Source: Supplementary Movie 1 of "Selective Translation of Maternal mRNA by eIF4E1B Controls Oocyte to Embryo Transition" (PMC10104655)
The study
The authors delete Eif4e1b, which encodes a cap-binding translation initiation factor, in growing mouse oocytes (Zp3-Cre; Eif4e1b-cKO) and compare the oocytes, eggs and embryos with those of wild-type (WT) females.

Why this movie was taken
It is live imaging from the fertilization tests. Ovulated MII eggs were collected from superovulated females and inseminated in vitro with normal sperm from adult C57BL/6J males. The supplement lists two parts, A (eggs from WT females) and B (eggs from Eif4e1b-cKO females), while the paper has two movie files. This one is probably A, WT, but the frames shown carry no label, so the genotype is unsure. It is a single-panel transmitted-light view of several eggs; no fluorescent marker is described and colours are not a readout. Time after insemination, frame interval and scale are not given.

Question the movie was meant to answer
What do the eggs, and any sperm in or around them, look like and do during in vitro fertilization, for comparison between the two genotypes?

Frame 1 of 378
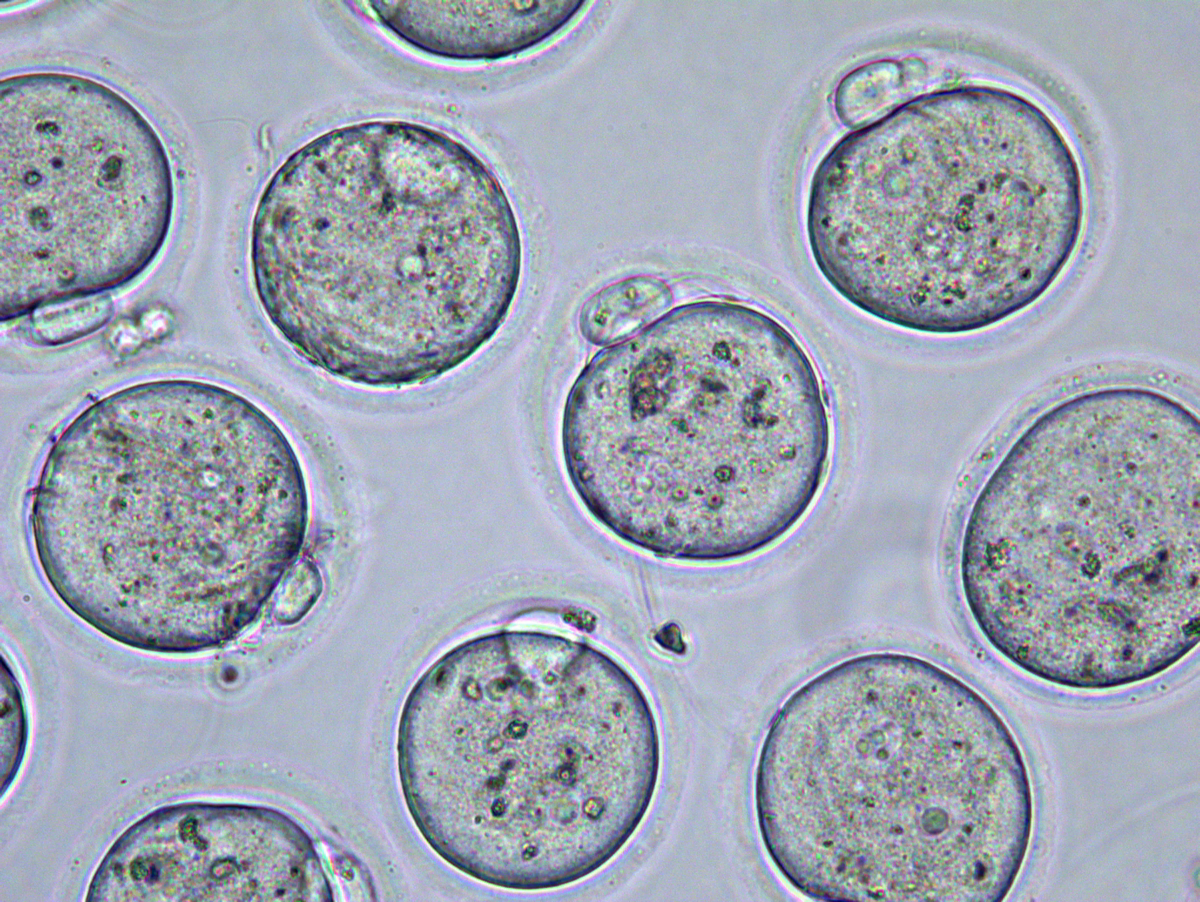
These are ovulated mouse eggs, each a single large cell inside its zona pellucida, the glycoprotein coat that appears here as a pale halo. A mature egg waits in metaphase II with its spindle under the cortex and its first polar body in the perivitelline space. Transcription is largely silent, so it relies on stored maternal mRNAs and their regulated translation, the process in which Eif4e1b acts. Normally a capacitated sperm crosses the zona and fuses with the egg membrane. Its PLCζ then triggers calcium oscillations that release cortical granules, block further sperm and restart meiosis, leading to second polar body extrusion and pronuclei. Because the sperm are normal, a difference between genotypes would point to the egg. The supplement says part B, the Eif4e1b-cKO eggs, shows several sperm gathered in the perivitelline space, so that space is the one to watch.

All the eggs in view are still one-celled, with intact, granular cytoplasm, and the cumulus cells are gone. Several carry a polar body pressed against a flattened cortex. One egg has a pale, granule-poor patch at its edge, which could be the spindle region or a fertilization cone. Fine projections at the edge of a neighbouring egg are probably sperm, and an egg in the middle of the group has fine curved lines, like flagella, in the gap beside its polar body. A still frame cannot show motility or fusion. I see no convincing pair of pronuclei, so fertilization is unproven, and this frame alone does not give the genotype.

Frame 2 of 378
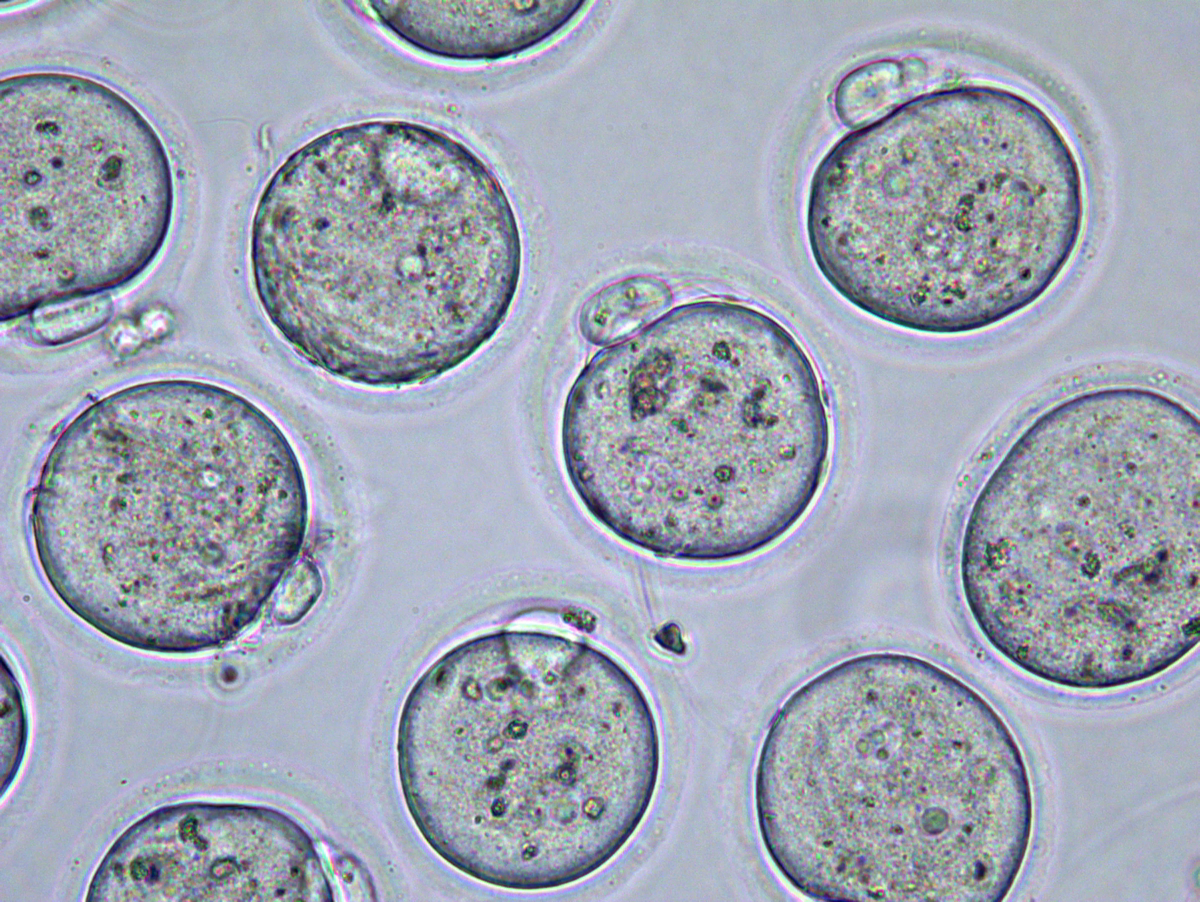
Live sperm are probably already moving inside the zonae of several eggs, because fine structures in the gap between zona and egg membrane change over this single frame step while the egg cytoplasm, cortex and polar bodies stay still. On the egg with the fine projections, away from its polar body, a small dark body at the margin becomes a more drawn-out, paler segment lying along the egg surface. In the middle egg, the curved lines beside the polar body shift. At the cortex of another egg, near its polar body, a faint oblique line fades. Eggs that show no such structures hardly change, so flicker is a poor explanation. A flagellum bending through focus would produce this, though one step cannot show a beat.

No cell shows a second polar body forming. Cell-cycle resumption takes tens of minutes to hours after fusion, so the still cytoplasm says nothing about whether any egg is activated.

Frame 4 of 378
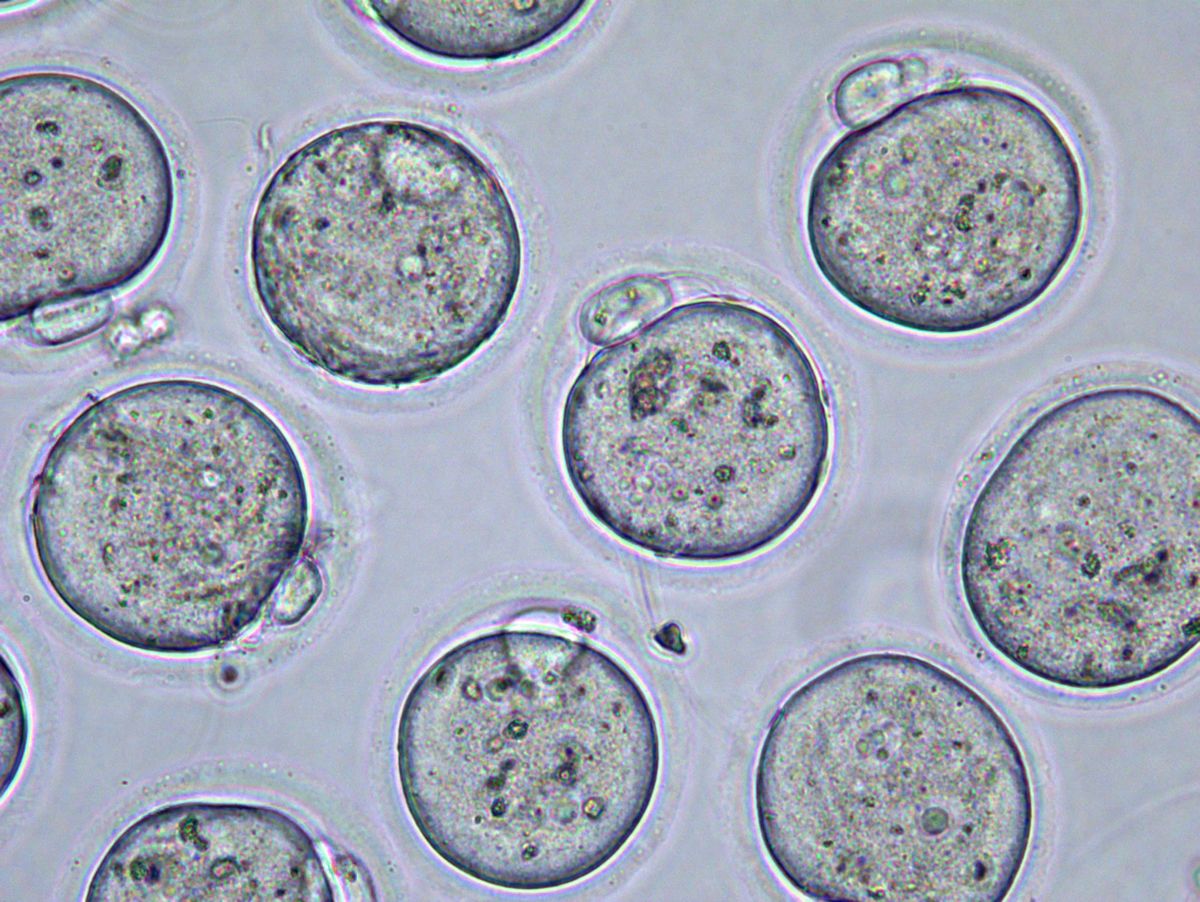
The egg with the fine projections now gives better evidence of live sperm at its surface. On the side away from the polar body, a slender dark structure first stands across the egg margin, shifts slightly, then is replaced by a short dark segment lying along the membrane. A neighbouring oblique segment darkens and then fades, while the egg's granules and polar body hold still. Such local, changing motion suggests one or more flagella beating. It is not alone: in the middle egg a fine curved line in the gap beside the polar body bows outward, and along the flattened side of another egg a thin line appears under the zona and is lost again.

A sperm that has crossed the zona keeps beating until it fuses, when its flagellum stops (in other mouse eggs, PMC12894720). This motion therefore probably comes from sperm that have not fused, though it says nothing about whether another already has. No egg shows a new polar body or pronuclei, so activation remains undetermined.

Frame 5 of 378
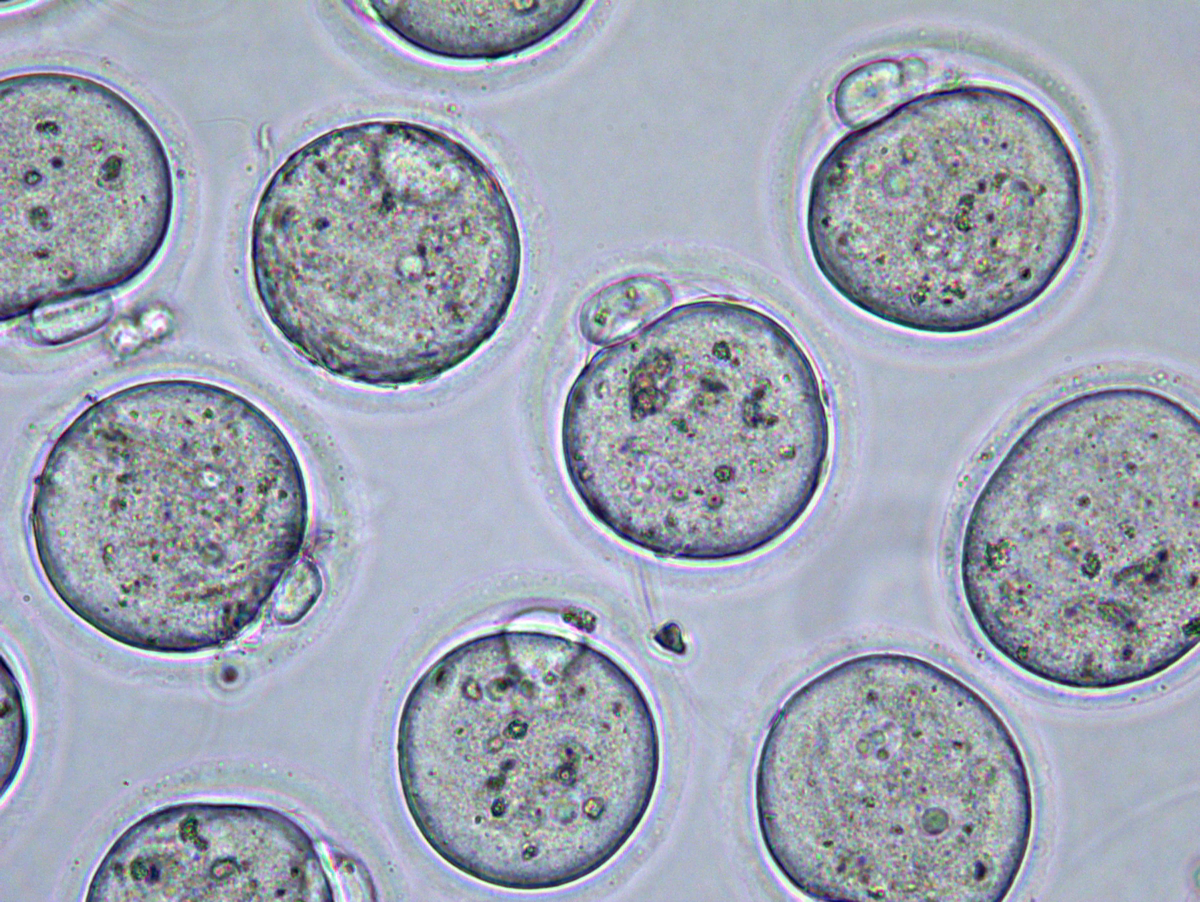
Sperm are beating in several eggs over this step, and the egg with the fine projections is not the most active of them. The structures along the lower rim of the egg with the granule-poor patch and around the polar body of an egg at the edge of the group change most, and the curved line in the middle egg relaxes back from its bowed position. On the egg with the fine projections, the mark across the margin shrinks to a compact spot while the oblique segment above it stays faint. The tuft by its polar body moves too, so it may include a sperm tail or be pulled by one.

The eggs themselves hold steady: cortex and granules keep their places, none is extruding a second polar body, and no pronuclei are convincing. One frame is probably far too short for meiotic progress to show, so activation stays undetermined.

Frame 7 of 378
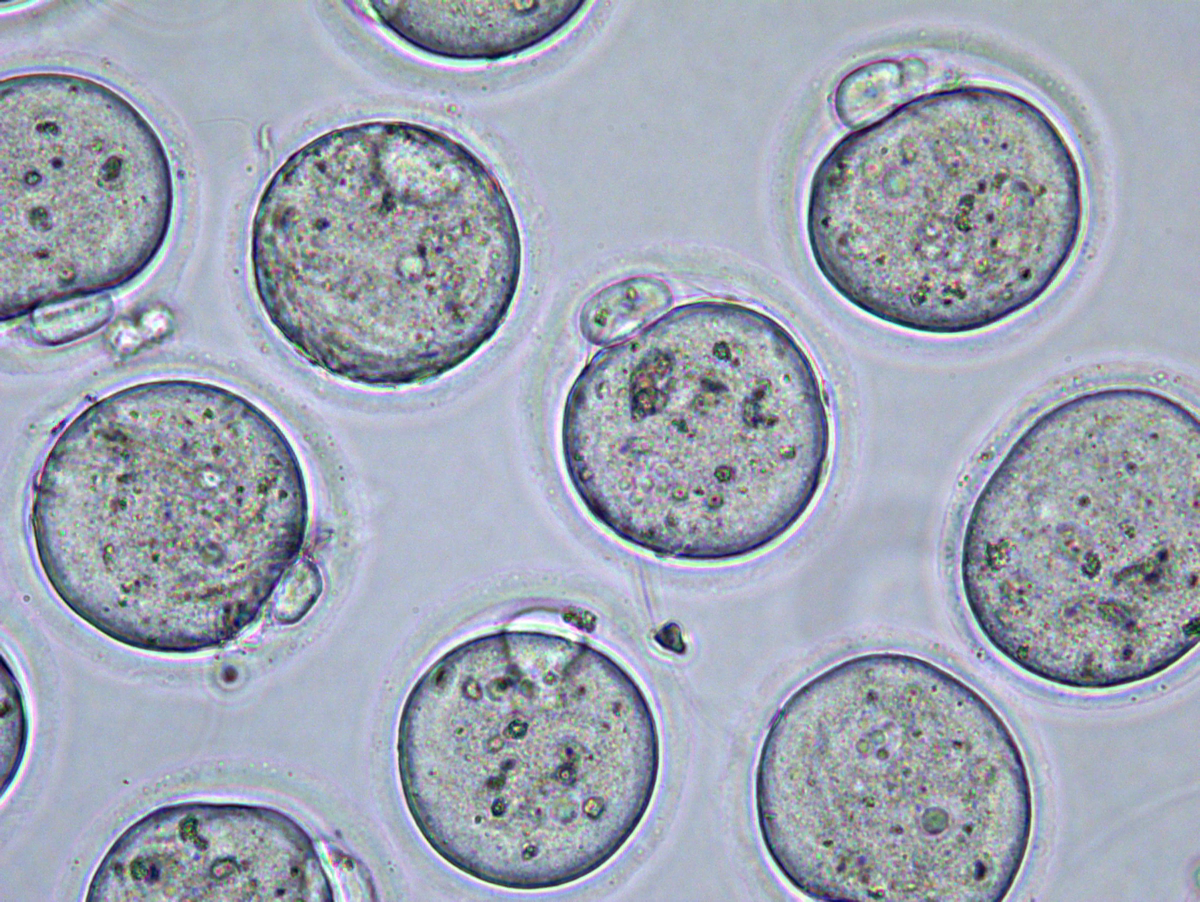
A sperm is still sweeping along the surface of the egg with the fine projections. On the side away from the polar body, the faint oblique segment becomes outlined and then darkens into a short dark segment just outside the membrane, while the mark lower on the margin stretches across the edge. Two places changing together could be two parts of one flagellum or two sperm. The egg's granules and polar body stay still, so the egg itself is not moving.

The segment hugs the membrane, well inside the zona's outer edge, which favours a sperm in the perivitelline space. The same is true elsewhere: in the middle egg the moving lines run in the gap between polar body and cortex, and in another egg a fine tail slides between the membrane and the zona toward its polar body. Their continued beating suggests these sperm have crossed the zona but have not completed fusion. No egg shows a new polar body or convincing pronuclei.

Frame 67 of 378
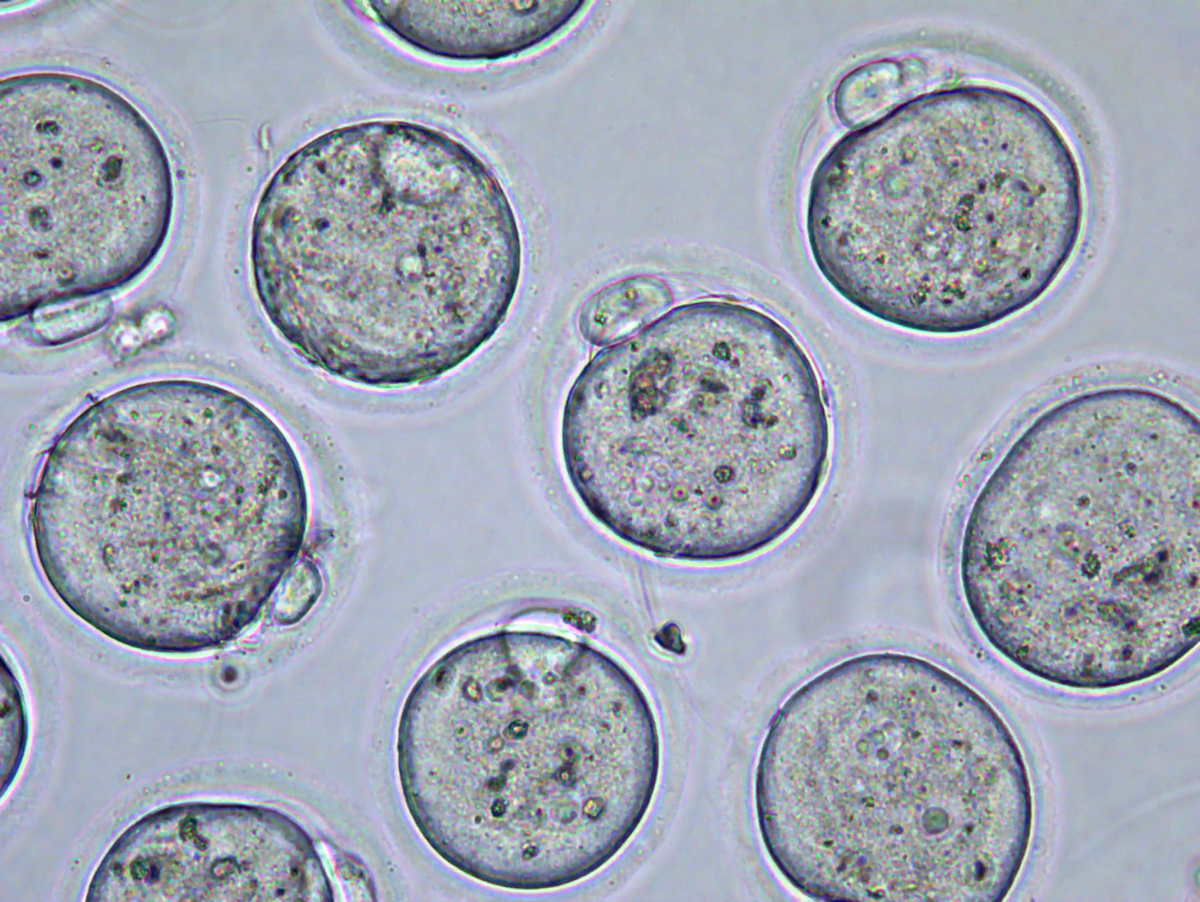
Sperm are beating in the perivitelline space of at least five eggs, so this is a general feature of the group. On the egg with the fine projections, a dark mark stands across the margin, fades and comes back at almost the same place. In the middle egg, fine curved tails swing between polar body and cortex. In an egg with a flattened side, a tail runs under the zona and repeatedly pushes granules in the polar body. Two more eggs, the one with the granule-poor patch and one with a lobed polar body, show tails sweeping over the cortex. Where the beat is clear it repeats about every five to six frames. The motion stops at the zona's inner edge and nothing swims in the medium, so these sperm have crossed the zona. Sustained beating argues that they have not fused.

No egg has extruded a second polar body or formed convincing pronuclei, and the granule-poor patch has not bulged. A tethered mouse sperm takes about 0.16 s per beat (PMC8159377), so these frames probably span only seconds, far too short to judge activation. The tuft beside one polar body twitches as well, probably moved by a sperm.

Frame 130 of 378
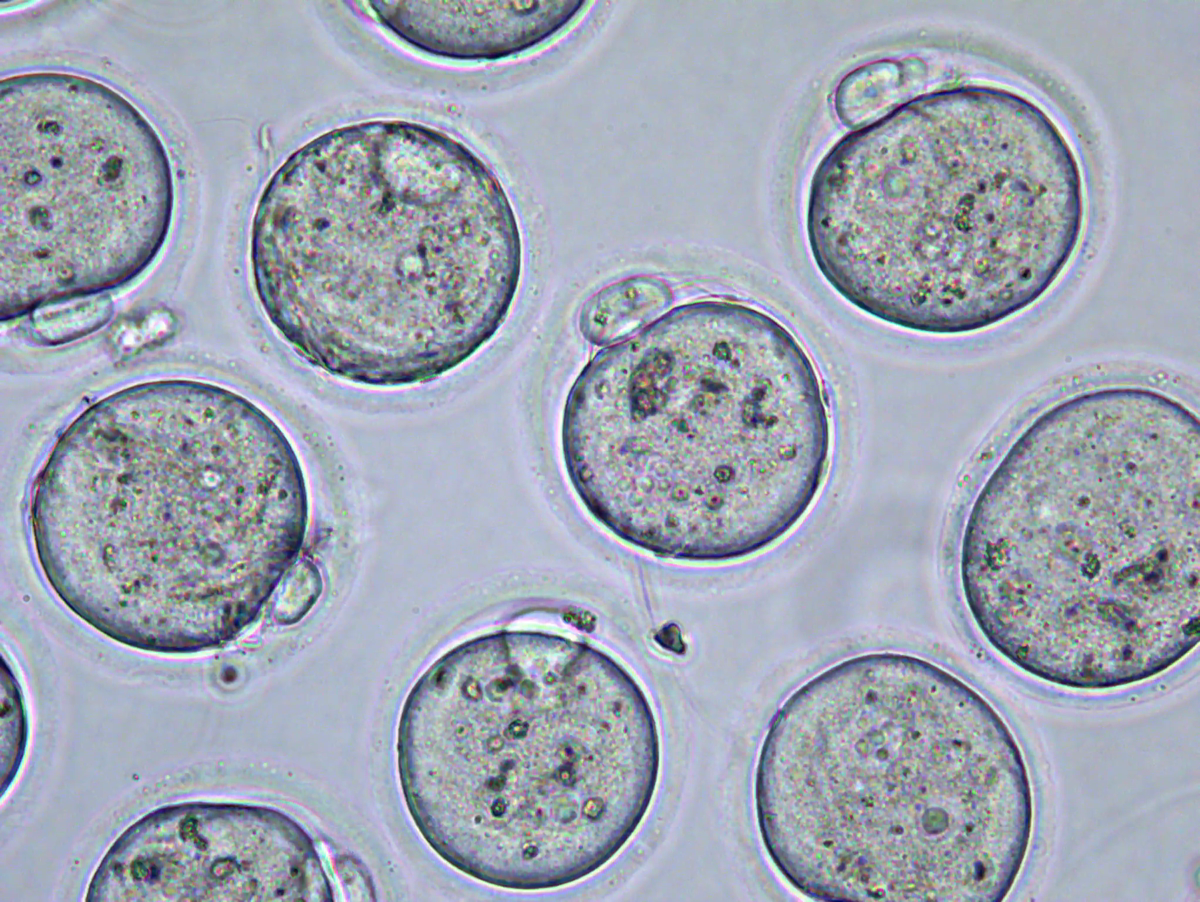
At least two sperm now share the perivitelline space of the egg with the fine projections. An oval body about the size expected for a sperm head has come to rest against the membrane from about frame 90, and the small dark body higher on the margin moved slightly toward it at about the same time. Below them, a dark segment still sits on the margin, swings to stand out across the egg edge, then drops back about every six frames. At ordinary video rate that would be roughly 4–5 beats per second, near the 7 Hz measured for tethered mouse sperm (PMC8159377); the frame rate is unknown. Hyperactivated beating of this kind depends on CatSper calcium entry.

The tails in the other four eggs keep beating too. In the egg with a lobed polar body, one flagellum can be followed from a pivot over the cortex, with its tip flicking at the zona every five frames. The bright paired fragment outside the eggs is inert and only drifts slowly. The eggs are unchanged: none shows a second polar body or convincing pronuclei, and the granule-poor patch has not bulged.

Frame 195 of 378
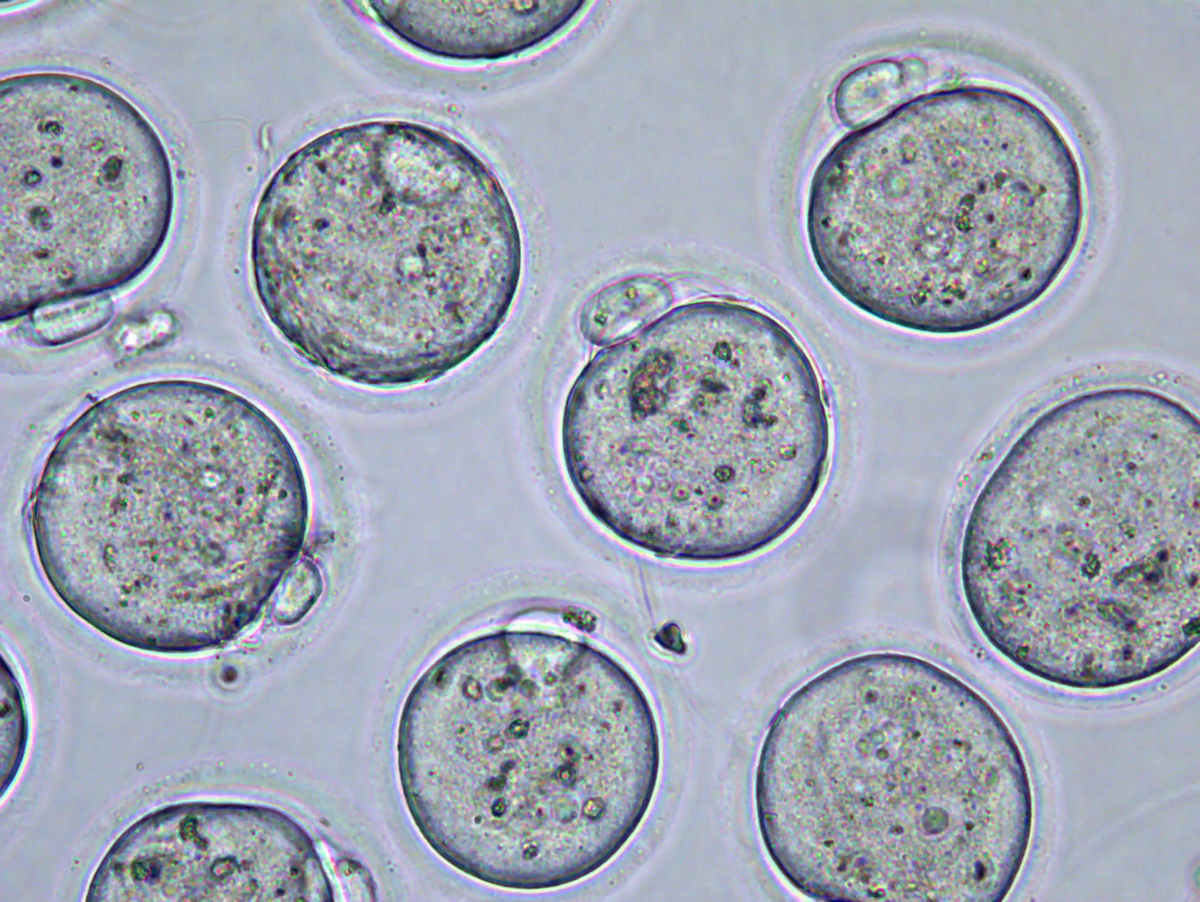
The sperm in the egg with the fine projections are still beating at the same pace, so their flagellar dyneins still have ATP. A line crosses the perivitelline space high on the margin, passes down along it and ends as a dark mark across the edge about every six frames, while the oval body, probably a second sperm's head, stays against the membrane above it. The downward passage suggests a bend travelling along a flagellum. With several tails overlapping, the position of its head is uncertain. The small dark body jolts briefly and settles back. None of these sperm moves inward, and there is no sign of the arrest expected at fusion.

The tuft by the polar body is at its most active here, its tip twitching about every six frames, so a live tail probably runs through it or pulls on it. Sperm in the other four eggs beat on. The eggs are unchanged, with no second polar body, convincing pronuclei or bulging of the granule-poor patch.

